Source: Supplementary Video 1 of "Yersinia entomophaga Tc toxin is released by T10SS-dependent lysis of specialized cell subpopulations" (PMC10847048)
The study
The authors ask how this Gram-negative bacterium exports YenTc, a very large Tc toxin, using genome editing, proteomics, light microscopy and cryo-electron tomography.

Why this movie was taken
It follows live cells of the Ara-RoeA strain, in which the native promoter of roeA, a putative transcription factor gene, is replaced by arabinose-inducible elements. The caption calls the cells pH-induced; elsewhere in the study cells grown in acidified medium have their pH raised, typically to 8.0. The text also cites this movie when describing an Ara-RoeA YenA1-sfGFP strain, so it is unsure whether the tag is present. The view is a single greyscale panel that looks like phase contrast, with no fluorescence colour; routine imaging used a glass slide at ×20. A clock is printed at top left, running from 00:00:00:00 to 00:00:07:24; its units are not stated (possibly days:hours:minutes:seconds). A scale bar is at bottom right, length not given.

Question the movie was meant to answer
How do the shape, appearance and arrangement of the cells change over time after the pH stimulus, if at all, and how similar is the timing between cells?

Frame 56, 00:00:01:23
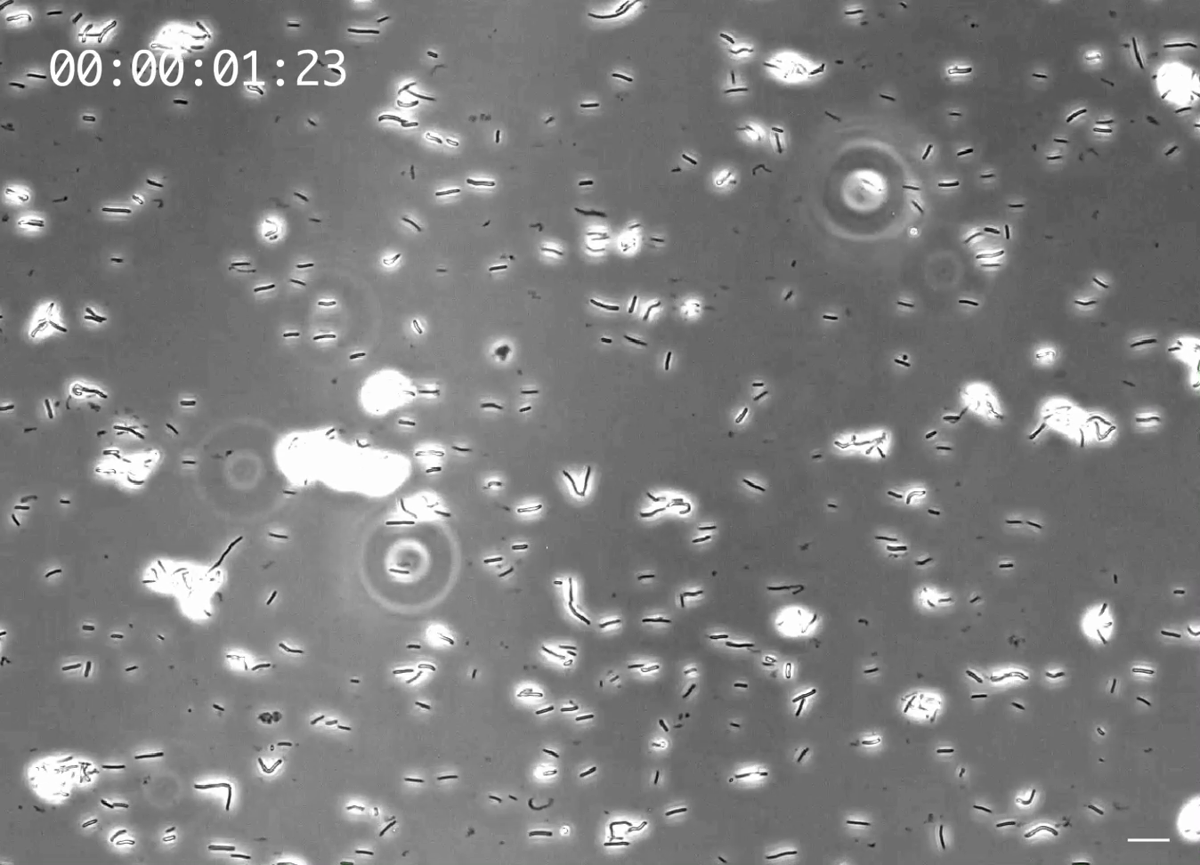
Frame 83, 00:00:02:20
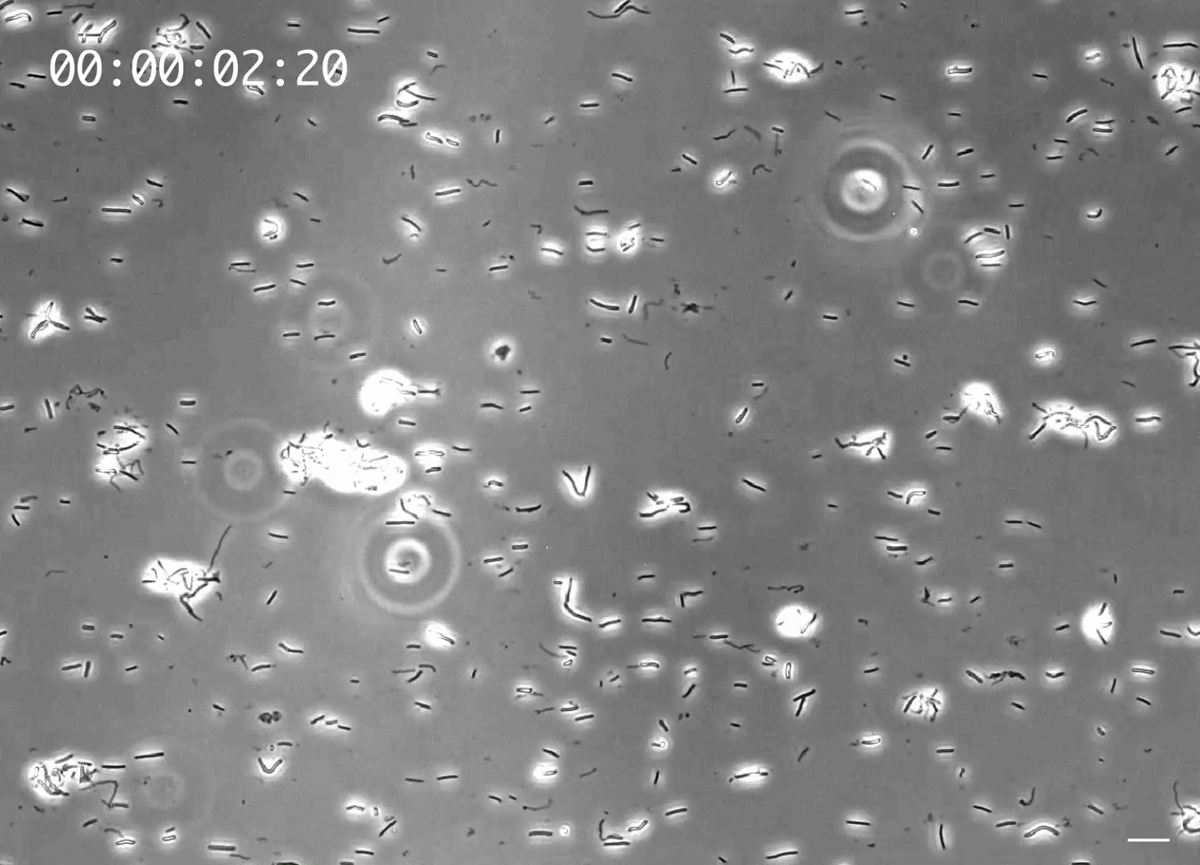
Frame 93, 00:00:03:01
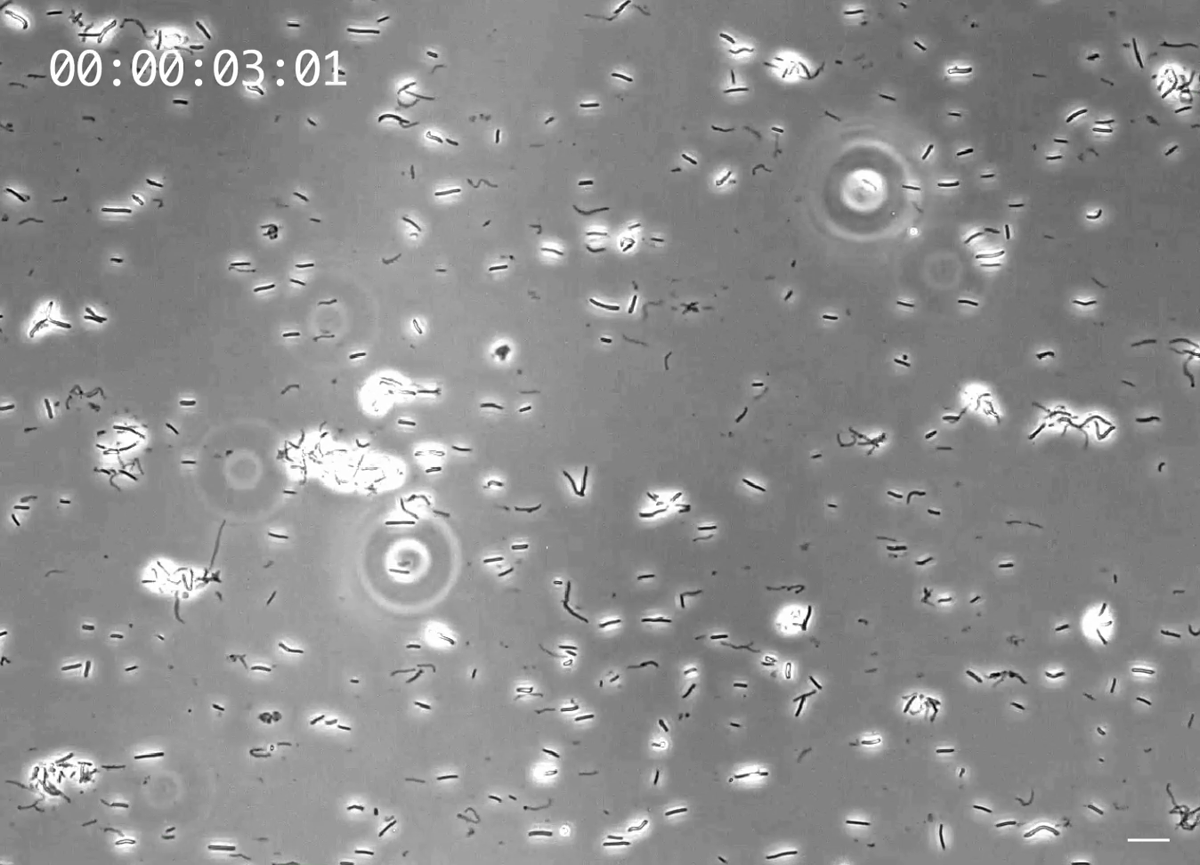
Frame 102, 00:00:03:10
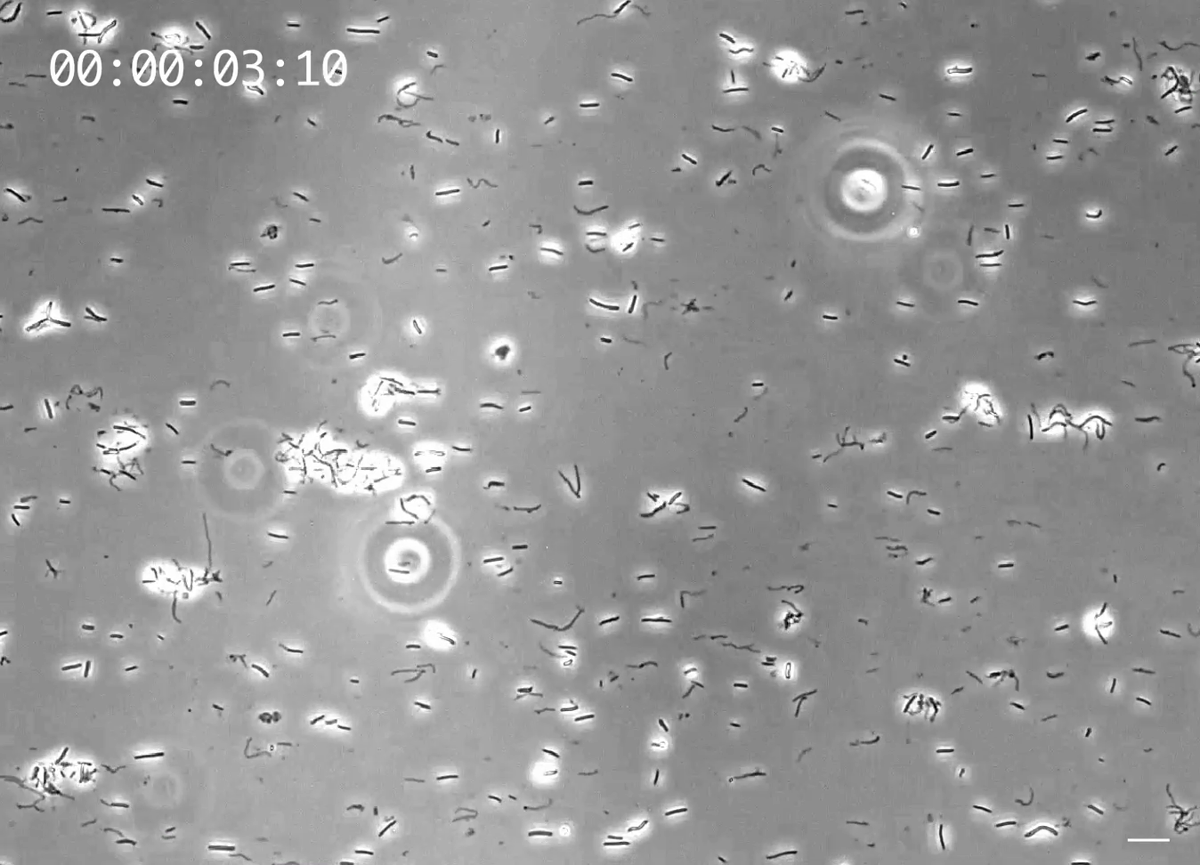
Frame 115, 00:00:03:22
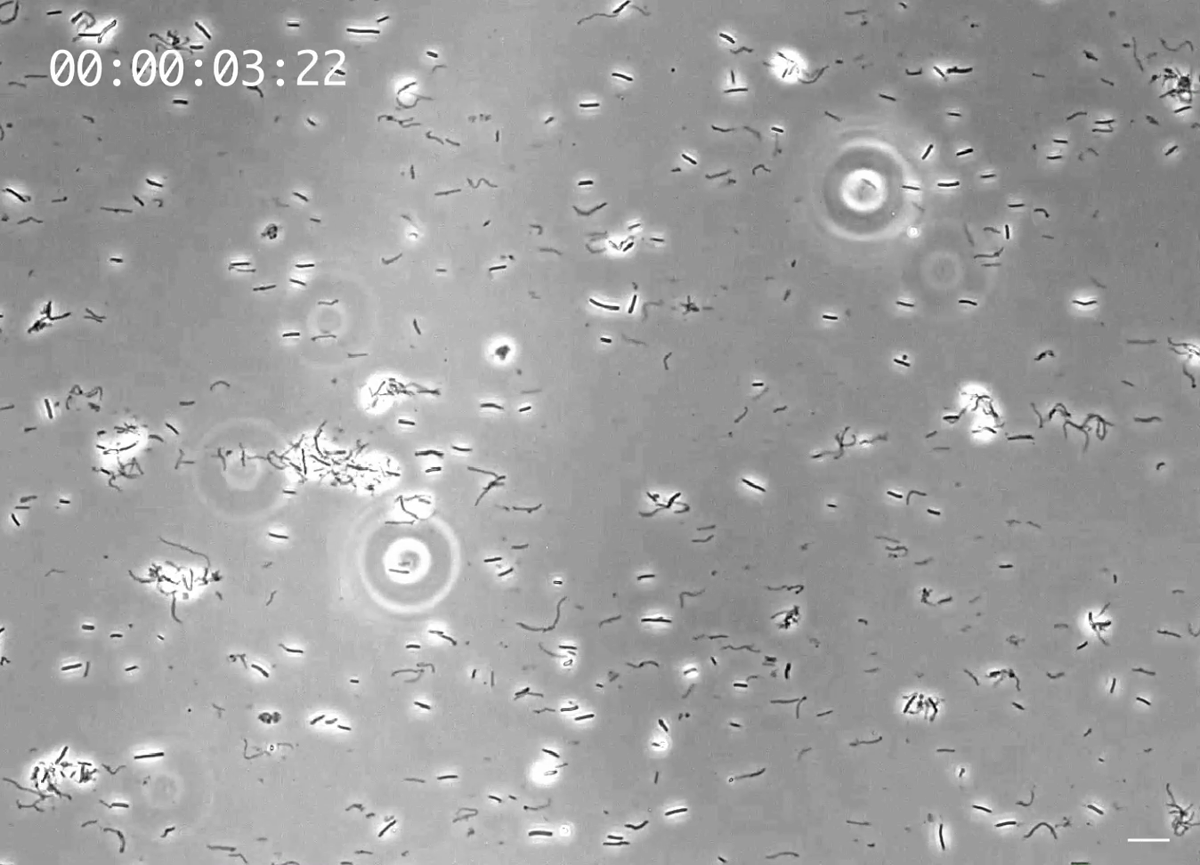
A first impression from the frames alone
Pale-centred rods pass through a dark stage before turning grey, suggesting graded content loss. Several thick, pale-centred rods follow the same order: pale centre with bright outline, then dark body, then thin grey body. The rod left of the V pair is pale until about frame 75, dark at 81-83 and thin and kinked by 88. The elongated mid-right cell is pale at 83, dark at 88 and thinner by 93-95. The tilted isolated rod is pale at 102, dark at 108 and thin by 122. In phase contrast, a falling optical thickness can take an over-thick object through maximum darkness before it fades. These cells may therefore leak over several frames rather than empty in one step, with the dark stage as an intermediate density. This could separate an early partial leak (for example inner-membrane permeabilization) from final wall failure, which is a guess.

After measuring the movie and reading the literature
Pale bacteria darken briefly before fading to ghosts
In one movie, all 14 pale-centred bacteria that were measured turned dark for several frames before fading to grey as they lysed, most likely because a dense cell losing its contents must pass through the darkest point of phase contrast; whether this marks a separate membrane-leak step was not tested.

Soldier cells of Yersinia entomophaga are large and packed with toxin, and when the pH rises a holin, endolysin and spanin cassette opens them. No permeability dye, protein signal, quantitative phase or knockout is available in this movie, so the cause of what follows is untested.

What is seen is firm. The first reader noticed pale-centred rods turning dark before becoming grey ghosts. Two of the named rods do this clearly (A and B) and a third matches a tilted rod at x416 y326. I then chose pale rods by their outline and followed them: 14 of 14 pass through a dark minimum, for a median of 7 frames, with about a third of the halo contrast left at the darkest point. The same rule applied earlier in these cells does give false hits, but only at frames 54-59, where the whole movie has a glitch; the events themselves begin at frame 72 or later and survive filtering in 14 of 14. Of 82 rods already dark, only 6 darken by more than 0.1, although their halo loss lasts about as long. Neighbours do not darken together.

The simplest reading, an inference, is optical. Phase contrast does not keep darkening as a cell gets denser; past a certain delay the centre brightens. A dense cell that empties must cross maximum darkness. So the lysing pale rods spend several frames partly emptied. Some results limit this. Half of the cores (7 of 14) were already below background just before loss. All 14 darkened slowly beforehand, as dark rods also did, which may be gain or focus. Width and solidity fell after the minimum in 13 of 14, so narrowing is mixed with emptying, and the outline before and during darkness could be compared in only three cells. Entry into darkness is mainly a single-frame step in 7 of 14, so 'gradual' is only partly right.

The further guess, an early inner-membrane leak distinct from wall failure, is not supported. The halo keeps falling through the dark state in all 14 and shows no plateau.

The source paper captions the movie as synchronous lysis and takes its stages from knockout tomograms. Its main figures could not be opened. The nearest paper opened, PMC10847046, reports loss of phase contrast with GFP leakage and ghost intermediates in the same species. What remains new is a small one: the ordered pale, dark, grey passage, counted in 14 rods from one movie, with no replicate and no pale rods to test in the S. marcescens movie.

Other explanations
1) Focus or brightness change, under 3%: neighbours do not darken together, onsets span frames 72-103. A real shared glitch exists at frame 59 and fools the dip rule there, but no pale-rod event falls on it.
2) Separate holin or endolysin stage seen as the dark state, about 10%: for, one-frame entry in 7 of 14. Against, cells stay within 0.12 of the minimum for only 3-7 frames while the halo keeps falling in all 14, and the aligned mean halo trace has no plateau in pale or dark rods.
3) Narrowing, rolling or bending as the main cause, about 10%: for, width and solidity fall in 13 of 14 after the minimum. Against, in the 3 cells where it could be measured the outline barely changed between pale and dark (overlap 0.85-0.88). It probably contributes to the later grey stage.
4) Condensation of the cytoplasm, about 4%: a denser cell should not lose its halo, and all 14 lose it.
5) Halo of a neighbour fills in the core, about 3%: well-isolated rods do it too.

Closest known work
Nearest: PMC10847046 (passages opened), same species. Timelapse: enlarged fluorescent cells lose phase contrast and leak sfGFP; the lysis cassette yields ghost intermediates before complete lysis. Same: staged loss. Differs: no pale-to-dark passage in the passages read. Left as new: the sequence and its frame counts in 14 rods.
PMC3869158 (passages opened): osmotically shocked E. coli; some cells lose GFP yet stay phase dark, others burst. Same: partial content loss in a phase-dark cell. Differs: trigger, and no pale start reported in passages read.
PMC10865782 (passages opened): lambda lysis, mostly sudden and polar, leaves less refractile rod-shaped ghosts. Same kind of cassette; differs in no pale start.
PMC10101115 (passages opened): RoeA and the same cassette; no such sequence in passages read.
PMC8055701 and PMC5364506: abstracts seen in search only; condensation with outflow after antibiotics, and quantitative recovery from phase contrast.

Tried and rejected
Pixel-event detection gave 330 events, mostly moving debris and bending ghosts. Earlier pale-cell detectors missed thin outlines or picked ghost loops. The final one has an area cap that under-samples long pale rods; manual traces for A, B and E were added, but those for D, F and G failed or hit a neighbour. Unfiltered dip rule: rejected as a stand-alone test because 42 of 130 null windows pass at the frame 54-59 glitch. Shape overlap: rejected for 11 of 14 cells because the pale outline was not segmented whole. Automatic hole counts in Video 6 are unusable. A halo plateau was sought and not found.

